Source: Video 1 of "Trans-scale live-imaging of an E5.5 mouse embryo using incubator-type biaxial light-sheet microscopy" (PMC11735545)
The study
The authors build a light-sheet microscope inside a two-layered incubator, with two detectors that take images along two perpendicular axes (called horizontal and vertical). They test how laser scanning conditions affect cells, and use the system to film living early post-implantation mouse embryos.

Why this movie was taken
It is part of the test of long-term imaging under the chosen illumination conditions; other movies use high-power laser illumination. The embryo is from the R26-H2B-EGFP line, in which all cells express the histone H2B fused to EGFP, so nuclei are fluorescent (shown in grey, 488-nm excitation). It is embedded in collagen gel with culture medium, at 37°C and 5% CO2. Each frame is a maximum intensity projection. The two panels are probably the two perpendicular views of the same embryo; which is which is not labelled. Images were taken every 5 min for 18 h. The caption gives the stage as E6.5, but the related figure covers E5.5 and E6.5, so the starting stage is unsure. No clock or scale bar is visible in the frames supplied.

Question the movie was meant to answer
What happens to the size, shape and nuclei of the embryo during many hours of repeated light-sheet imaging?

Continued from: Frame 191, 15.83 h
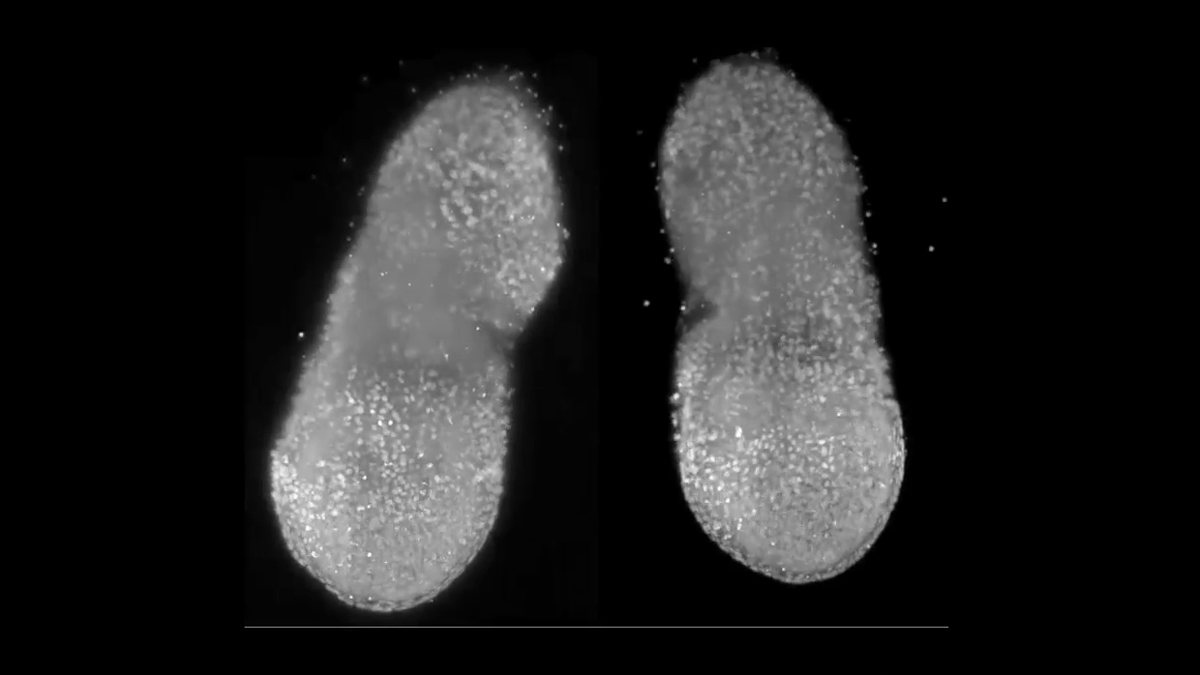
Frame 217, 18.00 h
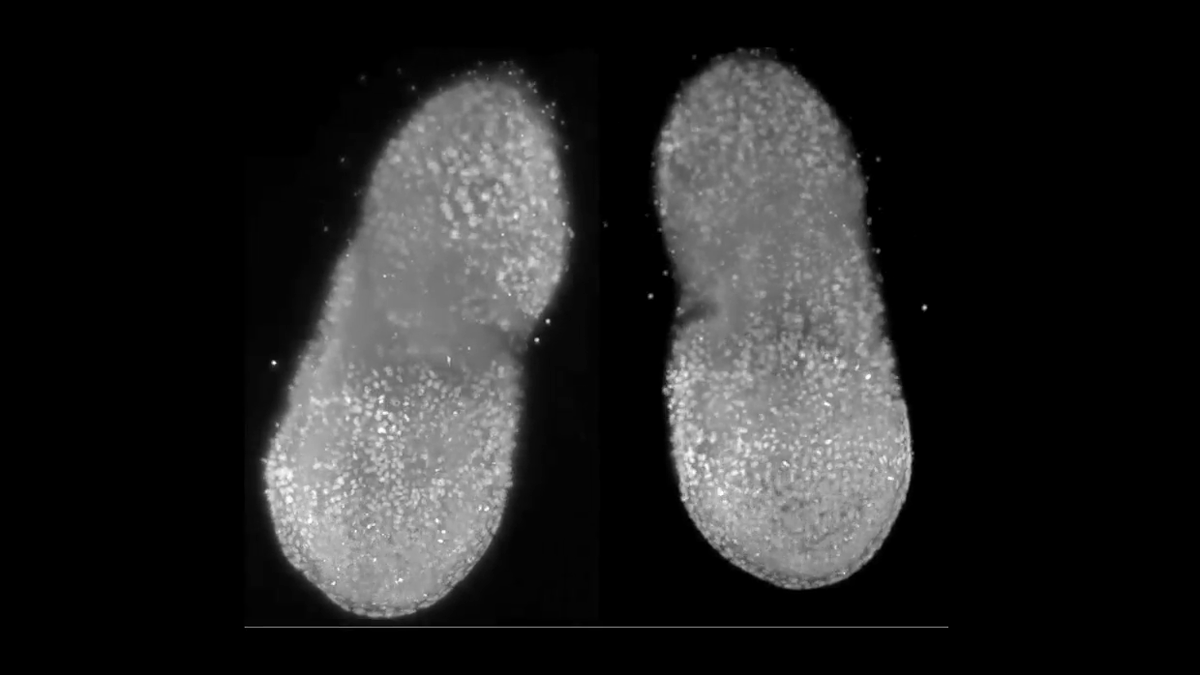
The embryonic half is still growing and dividing at the end of the recording. Both views widen by another 5–6% while the distal tip advances slightly, much as in the previous two hours. Near 17.6–17.8 h a cluster of nuclei in the boundary patch condenses into very bright bars and rings, which fit metaphase plates seen edge-on and end-on. Their outcome is visible: one bar splits into two bodies by 17.75 h, and by 17.9 h two rings have each given way to a pair of bars or compact bodies, still present at 18 h. This tissue therefore completes chromosome separation after some 18 h of exposure.

The nuclear band now reaches the opposite flank, and nuclei bridge much of the nucleus-poor zone, leaving a sparse area nearer the densely populated flank. In the perpendicular view, the central column merges further with its neighbours. Optical sections of the same embryo show thickened tissue inside the endoderm on one flank and, in the perpendicular plane, on both, against a thin opposite wall. Mesoderm spreading around the epiblast and proximally is therefore likely, but endoderm rearrangement is not excluded.

The endoderm stays continuous and the cone's nuclei remain distinct. Eighteen hours of imaging has not visibly stopped growth or tissue reorganization; subtler light stress, or slowing relative to an unimaged embryo, cannot be judged here.

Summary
A mouse egg cylinder grows by epiblast proliferation beneath visceral endoderm. At gastrulation, epiblast cells leave through the primitive streak as mesoderm. Here the cylinder starts slender and intact. By 2.33 h most of the very bright rounded cells around the ectoplacental cone have dwindled, probably damaged cells dying and detaching, and the cluster is nearly gone by 9.08 h. The embryonic half widens about 1.7- to 1.9-fold over 18 h and lengthens by roughly a fifth, mostly as its boundary with the extraembryonic region moves proximally; the whole conceptus lengthens by only about a tenth. Optical sections of the same embryo show one flank of the cup doubling in thickness, mainly by 5 h, while the cavity narrows, reopens near 5.3–6.1 h and then expands steadily.

From about 8 h, bright nuclei form a field with a sharp edge over the thickened flank. They cross the middle by 11.3 h, nearly reach the opposite flank by 13.6 h, and spread over much of the boundary region by 18 h. A posterior streak giving rise to migrating mesoderm best explains this asymmetry, but rearranging endoderm is not excluded. Mitoses ending in two separating bodies are seen from about 8 h until the last frames. The cone's nuclei become more distinct, and the endodermal outline stays continuous.

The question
The movie answers this partly. Size and shape are clear: comparing 0.00, 9.08, 13.58 and 18.00 h, the embryonic half enlarges in both views and becomes rounder without collapsing. Nuclei redistribute, remain numerous and show no widespread fragmentation. Cells still separate their chromosomes near 17.8 h. Early loss is confined mainly to bright cells around the cone (0.00 to 2.33 h). By contrast, the authors' E5.5 embryo damaged by a high-power laser hardly widens distally over 20 h, has many bright compact chromatin spots in its epiblast and ends with a ragged tip shedding cells.

Repeated imaging is therefore compatible with sustained growth, division and reorganization, notably because other E6.5 embryos filmed by light sheet at 1.5-min intervals developed abnormally after ten hours (PMC3704669). The movie cannot show that it is harmless: there is no unimaged control, no cell-death marker and no scale bar, the damaged embryo is younger, and projection hides cell layers. Normal growth rate and staging remain untested.

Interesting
1. A nuclear field spreads from one thickened flank around the embryonic half and proximally (8–18 h). It is probably mesoderm wings, then extraembryonic mesoderm; moderate confidence. Brachyury or Mesp1 lineage reporters, alongside an Afp or Sox17 endoderm reporter and tracking in the unprojected volumes, would separate mesoderm from endoderm.

2. The embryo gains far more girth than length. In the sections, cavity widening accounts for about two thirds or more of the gain at the cup's broad level, and thicker walls for the rest. Why the cavity widens is uncertain: fluid secretion, epiblast growth or weak lateral restraint by the collagen could contribute. The role of outside confinement in egg-cylinder elongation is disputed; one study found that E5.0 embryos elongated similarly in agarose gels from soft to stiff (PMC4670986). Culture in gels of different stiffness or in narrow microchannels, with cavity puncture and measurement of division orientation, would test this.

3. Bright cells around the cone disappear early while neighbouring tissue grows. The loss is clear; dissection damage is a moderate-confidence explanation, with light sensitivity as the alternative. Imaged and unimaged littermates, with a membrane-integrity dye before imaging and a caspase reporter during it, would distinguish these. Immunostaining could identify the cells as trophoblast or parietal endoderm.

